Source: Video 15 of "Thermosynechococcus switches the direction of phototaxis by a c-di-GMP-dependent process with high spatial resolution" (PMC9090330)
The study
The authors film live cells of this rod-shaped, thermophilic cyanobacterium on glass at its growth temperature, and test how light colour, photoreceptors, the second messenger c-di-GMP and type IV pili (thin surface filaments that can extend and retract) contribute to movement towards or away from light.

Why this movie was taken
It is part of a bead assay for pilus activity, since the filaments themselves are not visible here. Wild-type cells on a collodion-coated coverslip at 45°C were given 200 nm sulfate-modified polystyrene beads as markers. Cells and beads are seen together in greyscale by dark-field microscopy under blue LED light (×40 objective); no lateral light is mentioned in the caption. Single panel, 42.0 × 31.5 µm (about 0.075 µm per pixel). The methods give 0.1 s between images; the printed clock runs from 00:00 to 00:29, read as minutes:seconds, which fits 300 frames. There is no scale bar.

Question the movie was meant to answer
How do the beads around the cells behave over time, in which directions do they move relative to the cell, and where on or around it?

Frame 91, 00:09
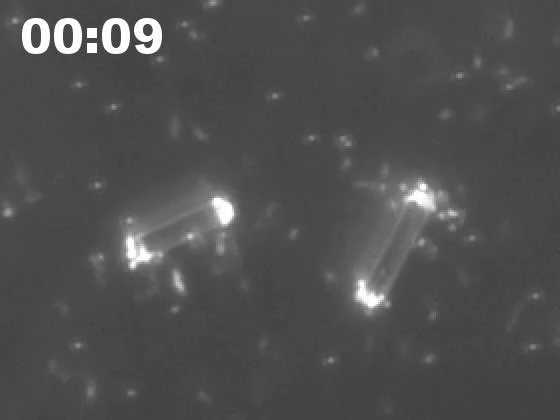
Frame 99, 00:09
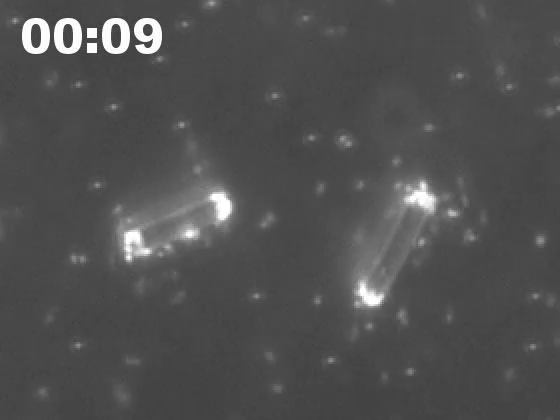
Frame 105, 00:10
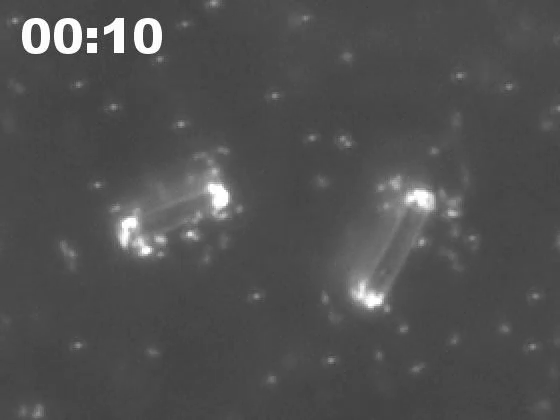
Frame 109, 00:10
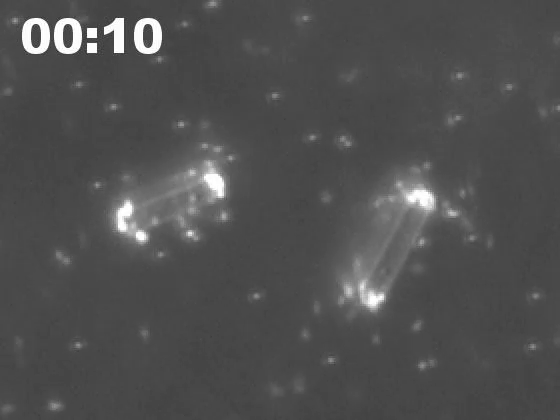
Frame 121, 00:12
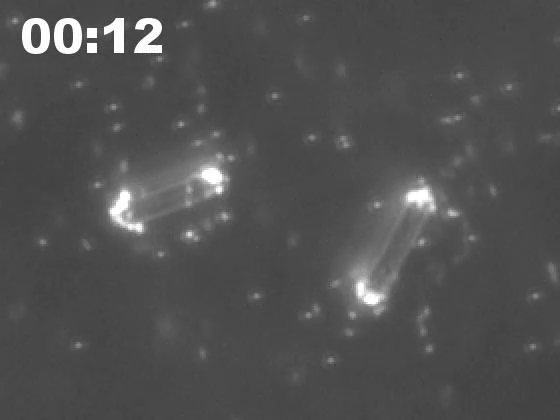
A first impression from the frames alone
Broadside motion looks like a repeating sawtooth: quick advance, slow return, about every 10 s. Seen: the upper pole is farthest back near frames 86-91, about 195 and about 300, and farthest forward near 129 and 230. The advances take roughly 2-4 s (about 95-129, then 197-214 with a small further creep). The returns take about 6 s (129-195 and 235-300). The notes describe each step but not this repeat, which covers only about two cycles. Inference: quick pulling by pili on one side of the poles, then slow slippage, recoil or counter-pulling, could form a relaxation oscillation. The cell would then shuttle in place instead of travelling when no lateral light is mentioned. Two cycles could arise by chance.

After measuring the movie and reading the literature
Cell jerks sideways back and forth, no clock
In one 30-second movie, one of two rod-shaped cyanobacteria jumps sideways and drifts back by one to three micrometres, but neither a regular rhythm nor a reliable difference between forward and backward speed is shown, and randomly changing pulls by pili could explain it.

What cannot be tested comes first. The movie holds two cells for 30 seconds, with no mutant, no visible pili and no longer track, so neither a rhythm nor its cause can be established here.

What is seen: 1 of 2 cells moves broadside back and forth. Outline fits that do not rely on its bead-laden poles show it sinking about 1.1 um by frame 88, rising about 2.7 um by 127, falling 0.7 um by 168, rising about 1.1 um by 237 and falling about 1.2 um by 300. Glass-bound beads wander by about a pixel, and a mid-cell kymograph shows the same motion.

The two advances peak at 1.7 and 1.1 um/s and the three returns at 0.3-0.7 um/s. That ordering has a one-in-ten chance of arising at random; including a small early forward-and-back step leaves p = 0.11. 10-90% durations overlap, and single poles fall back at up to 1.5 um/s. 'Quick advance, slow return' therefore describes this clip and no more. 'Sawtooth' fits poorly: there are long dwells, the first five seconds are almost still, and only one of two cycles closes.

The ten-second period is not supported. The autocorrelation peak is 0.32 in the reader's window and 0.20 from frame 48; aperiodic velocity noise reaches these in 8% and 30% of runs, and random steps often do too. The neighbouring cell drifts about 1 um once, with negative autocorrelation near ten seconds. In Video 16, under lateral light, a perpendicular cell travels 5.7 um with almost no reversal.

The likeliest cause, by inference, is opposed pulling by pili at both poles with random changes of balance (about 65%). Both poles advance within two frames of each other yet fall back 1.3 s apart, steps occur both ways, and both advances are followed by a hold, which simple recoil would not predict. Against it, moving-bead counts on the flanks do not predict direction, and one smooth return looks like slippage. Flow does not explain the fastest advance, when free beads show near-zero mean drift, but free beads moved with the cell in the second advance, so a contribution there stays open.

The source paper does not report or plot this, although it shows that cells without directional light, or with blue light, have no mean displacement. Trapped tug-of-war motion with slow phases and fast jumps is described for Pseudomonas. What is left as new is one sideways example in one cell, which needs minutes-long tracks of many cells, with and without lateral light.

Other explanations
1. Quick pull, then passive recoil or slippage as the main cause of returns (about 20%). For: 1 of 3 returns (138-168) is a smooth creep at 0.2-0.3 um/s. Against: 2 of 2 advances are followed by a hold (about 1.1 and 2.3 s) and the last return quickens late (frame 268), where recoil should be fastest at release. Slippage after a late detachment is not excluded.
2. Relaxation oscillator with a preferred period of about 10 s (about 6%). For: backward peaks near frames 57, 151-165, 268 and forward peaks at 104 and 210 are about 10-11 s apart. Against: two cycles, unequal sizes, nulls p = 0.08-0.30 or higher, absent in the other cell and in Video 16.
3. Fluid flow (about 3%). Against: neighbour cell uncorrelated (-0.11); free beads near zero mean (-0.04 um/s) in the fastest advance, cell 1.3 um/s. For: correlation of cell velocity with far beads 0.23, and free beads did move the same way in the second advance (0.51 um/s against the cell's 0.60) and first return (-0.37 against -0.23), so flow may contribute there.
4. Tracking artefact from beads on poles (about 1%). Against: outline fit and mid-cell kymograph agree.
5. Something else, such as surface heterogeneity or trapped beads acting as anchors (about 5%); untested.

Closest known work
PMC5385500 (opened), the nearest: model and tracks of twitching P. aeruginosa with trapped tug-of-war states, slow motion and fast jumps on release of one of two opposed pili. Same: local, jerky fast-and-slow motion without net travel. Left as new: only that one Thermosynechococcus rod does this sideways, with both poles attached.
PMC9090330 (source, opened): same sideways geometry in this species, as net travel under lateral light.
PMC12288463 (review, opened): perpendicular movement by pili from both poles; no shuttling in the passages returned.
PMC8609350 (review, opened): nothing on shuttling in the passages returned.
PMC4263163 (search listing only): slingshot motion in P. aeruginosa.
PMC6992375 (search listing only): aperiodic vertical oscillation of about 90 nm in Myxococcus gliding, a different phenomenon.

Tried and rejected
Rejected as causes: stage drift, duplicated frames, pole-bead bias. Flow: rejected as the main cause, but a contribution to the second advance and first return remains open. Flank bead counts as predictor: null, and too crude to count as a negative. Period: tested against three kinds of aperiodic null, not supported. Speed asymmetry: exact test p = 0.10-0.11, not established. Right-hand cell as second case: no cycle. Video 5 off-phases: 5 s sampling, unusable. Video 13 track: unreliable. Not runnable here: mutant comparison, labelled pili in the same cell, longer tracks.

